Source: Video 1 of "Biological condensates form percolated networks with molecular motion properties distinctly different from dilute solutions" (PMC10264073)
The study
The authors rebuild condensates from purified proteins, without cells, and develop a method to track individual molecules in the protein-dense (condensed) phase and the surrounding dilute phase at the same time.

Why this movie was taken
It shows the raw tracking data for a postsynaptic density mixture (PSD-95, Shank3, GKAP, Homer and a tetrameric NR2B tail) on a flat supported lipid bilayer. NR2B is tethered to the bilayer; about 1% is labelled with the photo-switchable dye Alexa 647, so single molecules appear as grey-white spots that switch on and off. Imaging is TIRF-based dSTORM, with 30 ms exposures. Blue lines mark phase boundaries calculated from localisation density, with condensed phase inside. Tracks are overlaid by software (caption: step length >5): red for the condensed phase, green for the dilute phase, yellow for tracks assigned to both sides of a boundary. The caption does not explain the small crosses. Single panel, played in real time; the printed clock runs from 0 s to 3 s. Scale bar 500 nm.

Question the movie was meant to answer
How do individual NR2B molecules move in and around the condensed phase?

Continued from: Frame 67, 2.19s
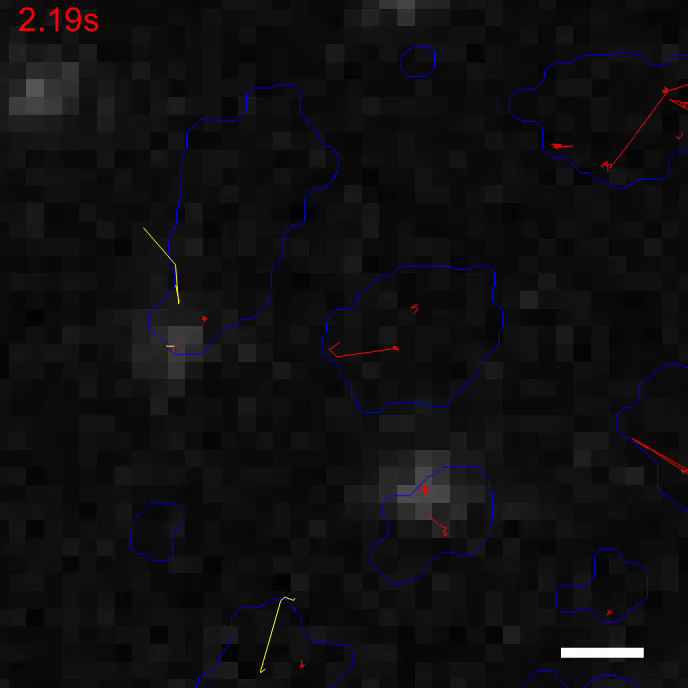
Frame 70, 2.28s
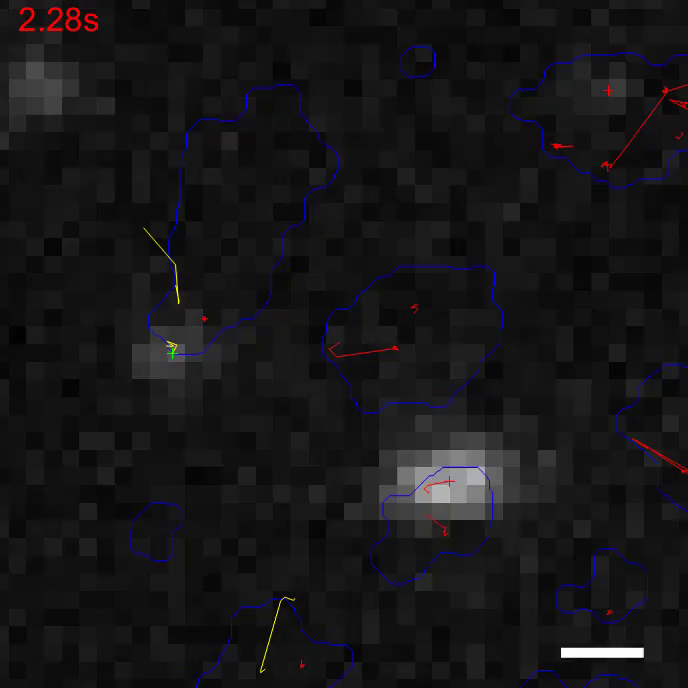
Two NR2B tails now share the patch below the central one. Its tracked tail brightens at 2.22 s with a step of only about 30 nm, but the following steps lengthen to roughly 45 and 90 nm, as if it were sliding deeper. At the same time, light builds from 2.25 s at a second site about 300 nm away while the original site stays bright. By 2.28 s the signal is elongated and the track position falls between the two sites. A second network-held tail switching on would pull the fitted position across, so this is much likelier than one tail losing its PSD-95 bonds.

The tail at the elongated patch's tip stays within about 80 nm, yet its label flips to condensed and back to dilute by 2.28 s. This supports the earlier doubt about entry: it is probably held near an uncertain edge.

In the upper patch, a weak condensed-labelled emitter lights some 200-350 nm from sites where tails were held earlier (0.84-0.93 and 1.17-1.5 s). Outside, the immobile emitter persists, while the one at the edge of view is dark by 2.22 s without visibly moving away.

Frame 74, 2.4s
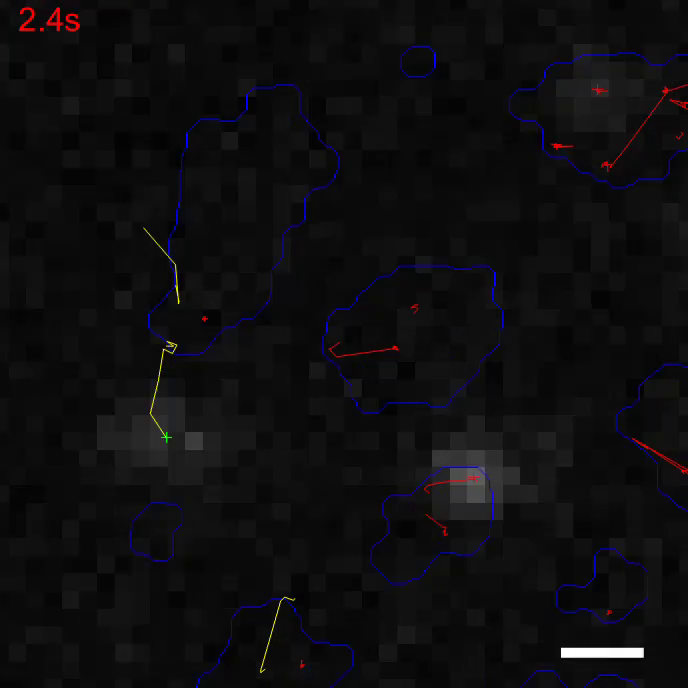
An NR2B tail now appears to leave the elongated patch, the best-supported escape so far. It lingers at the tip until 2.31 s, then takes three steps of roughly 180-200 nm and ends some 500 nm outside. The light moves with the track and the tip goes dark, so a single released tail is likelier than for the earlier exit. Steps of this size correspond to roughly 0.3 µm²/s. Losing its last PSD-95 bonds would explain the abrupt change from pausing to bilayer diffusion. The spot is faint and spread, partly perhaps from motion during exposure, so separate emitters cannot be excluded.

In the patch below the central one, the original site fades after 2.31 s and the track shifts about 120 nm to the second site, then holds. This supports two tails, not sliding. The upper-patch tail brightens and dims within about 70 nm.

Outside, the long-lived immobile emitter fades in place by 2.34 s after about 0.4 s. An emitter beside the smallest patch shows only then, within a few tens of nanometres of where one stayed from 0.3 to 0.72 s. A fixed holding site there, perhaps an unresolved cluster or the patch's own rim, would explain light returning to the same spot.

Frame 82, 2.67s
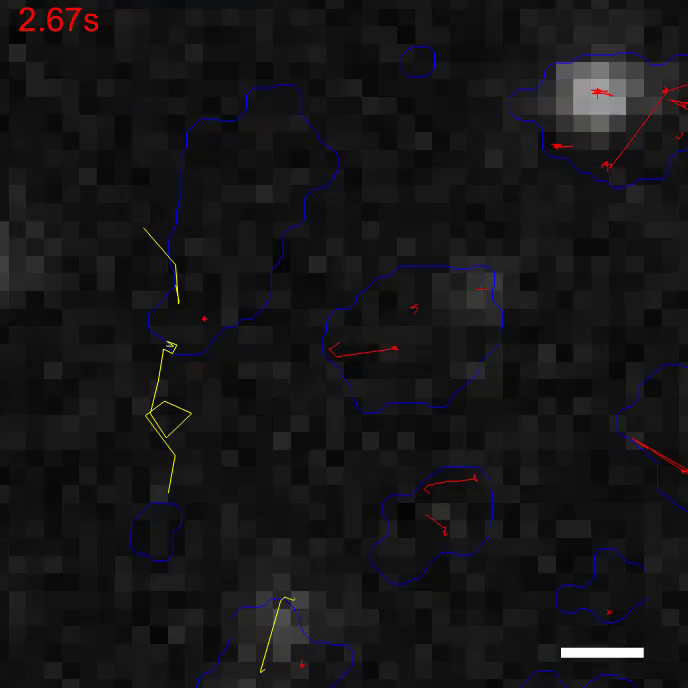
The NR2B tail that left the elongated patch keeps wandering on the bilayer, which strengthens the escape reading. From 2.4 to 2.55 s it takes five steps of roughly 150-300 nm, looping once before moving on. Light follows the track wherever shown, and separate dyes are a poor explanation for such a chain of positions. The steps give about 0.4 µm²/s, as expected for a tethered tail that has shed its PSD-95 bonds. It ends some 50 nm short of the next condensate, the tiny patch where an emitter sat at 0.87-0.96 s, and is dark by 2.58 s, so neither capture nor passing by can be claimed.

The upper-patch tail is the contrast: still lit after about 0.4 s, it stays within roughly 100 nm as its brightness rises and falls, so the network still holds it.

An untracked emitter lights at the lower patch's edge by 2.58 s, about 1 µm away, too far for the same molecule. It lies near where the earlier entry began and persists to 2.67 s; a tail held there would weaken that entry.

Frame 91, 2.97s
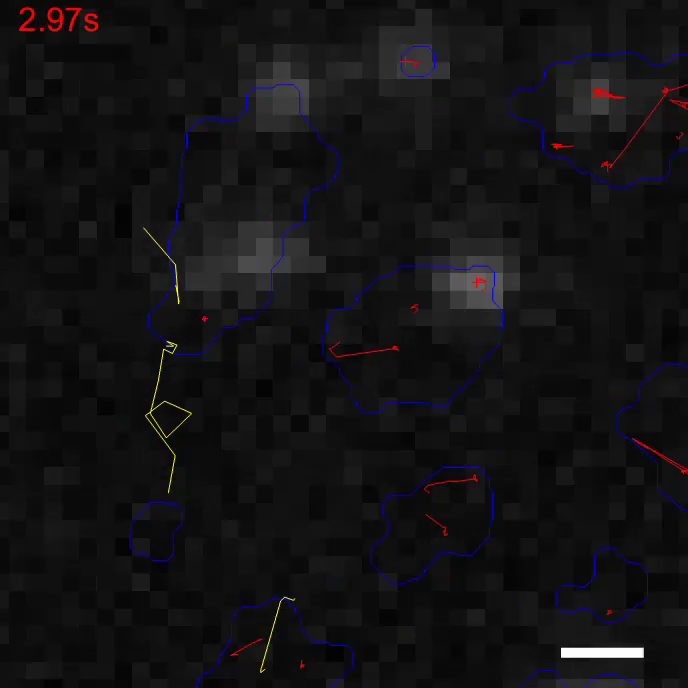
NR2B tails stay held at their sites as the movie nears its end. In the central patch's corner, one tail remains within roughly 80 nm for 0.3 s, even across a near-dark moment at 2.91 s, consistent with a bound molecule whose dye blinks. The upper-patch tail has now lasted about 0.7 s; its apparent 150 nm excursion near 2.88 s coincides with light rising about 350 nm to its side from 2.85 to 2.94 s and then reverses, so a neighbour switching on probably pulled the fit.

The lower patch shows this artefact directly: at 2.76 s two emitters shine together about 400 nm apart. The new track starts between them, then moves about 200 nm in two steps to the far one as the near-edge tail goes dark. That far tail then holds to 2.94 s. The earlier entry there, with similar geometry, is therefore doubtful.

A tail in the tiny round patch shifts only about 90 nm from 2.85 s, so even this small cluster may hold NR2B. No new crossing is tracked, leaving the elongated patch's later exit as the strongest exchange event.

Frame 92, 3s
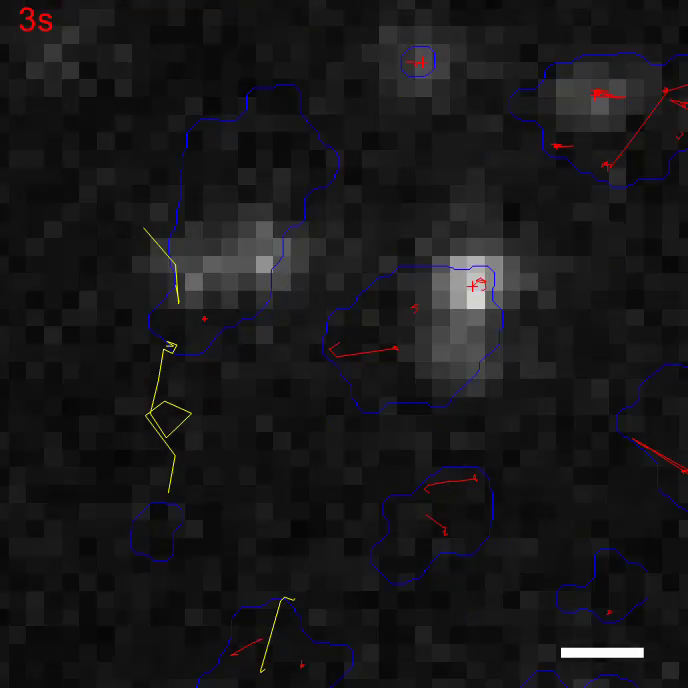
NR2B tails remain held in the final 30 ms, while extra dyes switching on reveal neighbours in the same condensates. In the central patch's corner, the tracked tail brightens and shifts only about 35-50 nm. New light rises some 400 nm deeper in while the corner stays lit, so it is a second molecule rather than the first one moving inward, and it may have pulled the fitted position slightly.

In the elongated patch, one side emitter persists as another brightens about 420 nm across, within roughly 150 nm of the first apparent exit's path. Several tails near that site keep that early exit doubtful. The emitter at the far end goes dark without a visible departure.

The tiny patch's tail stays lit as its position steps back about 100 nm and remains inside the outline, so it has not been released. Faint, spread light appears outside the outlines, perhaps from a diffusing tail, but no track tests this. No crossing is tracked, so the movie ends with long holding well supported and exchange resting mainly on one convincing exit.

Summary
NR2B tails, tethered to a fluid bilayer, can each bind several PSD-95 molecules. In other work, PSD-95 links through GKAP and Shank3 to Homer, and this multivalent network condenses and recruits NR2B (PMC10611757). The patches are already formed at 0 s. Over 3 s, most tails that can be followed inside them stay within tens of nanometres until their dyes go dark: the elongated patch's tip tail from 1.65 to 1.92 s, and upper-patch tails from 1.56 to 2.01 s and from 2.28 s to the end. Sites often relight, as at 1.29 and 1.89 s, so holding probably outlasts a dye's on-period. Several apparent long jumps (0.72, 1.53, 2.31 s) fit neighbouring tails blinking in turn better than one moving tail; at 1.5 and 2.28 s both sites are lit together. The early apparent exit has the same flaw: at 0.12 s an emitter already shines where that track ends. The apparent entry by 0.39 s rests on one 450 nm step. The clearest exchange begins after 2.31 s, when a tail lingering at the elongated patch's tip leaves and wanders over the bilayer until 2.55 s, with steps of roughly 150-300 nm per 30 ms.

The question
The movie answers this partly. Inside condensates, NR2B tails mostly move only tens of nanometres over 0.1-0.7 s (1.65-1.95 s and 2.28-3 s). Outside, the one well-tracked tail diffuses at about 0.3-0.4 µm²/s (2.34-2.55 s), in line with release from PSD-95 bonds. In related PSD droplets, photobleaching recovery gives about 0.009 µm²/s for NR2B, with most of it mobile (PMC12141447), so the held tails may be slow rather than permanently fixed. The pause at the edge before departure suggests that holding alternates with freer motion, but one exit cannot give rates. Entry is not convincingly shown, and whether a held tail hops within the network remains open because blinking neighbours mimic jumps (2.28, 2.76 s). Short dye-on times and computed boundaries limit the rest.

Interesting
1. Two NR2B emitters stay put outside any outline for about 0.4 s each (0.3-0.72 s; 1.89-2.31 s), and the first site, just beside the smallest patch, relights at 2.34 s. They could sit on clusters too small to be outlined, on a patch's unresolved rim, or on bilayer defects. Immobility is fairly sure, its cause unknown. Imaging NR2B on the bilayer without PSD-95, then adding scaffolds stepwise, would separate these.

2. Even small patches seem to hold tails (lobed patch, 1.68-1.83 s; tiny round patch, 2.85-3 s). A few scaffold molecules may be enough for trapping. Confidence is moderate to low, with one tail in each. Dwell time could be measured against patch size using a more photostable dye.

3. Emitters return to nearly the same places inside patches (1.11-1.29 s; 1.86-1.92 s), which could mark locally dense network or simply one long-held tail. Confidence in repeated sites is moderate, in network structure low. Two-colour imaging of PSD-95 and NR2B, with NR2B mutants that bind PSD-95 weakly, would test whether the sites follow scaffold density and binding strength.

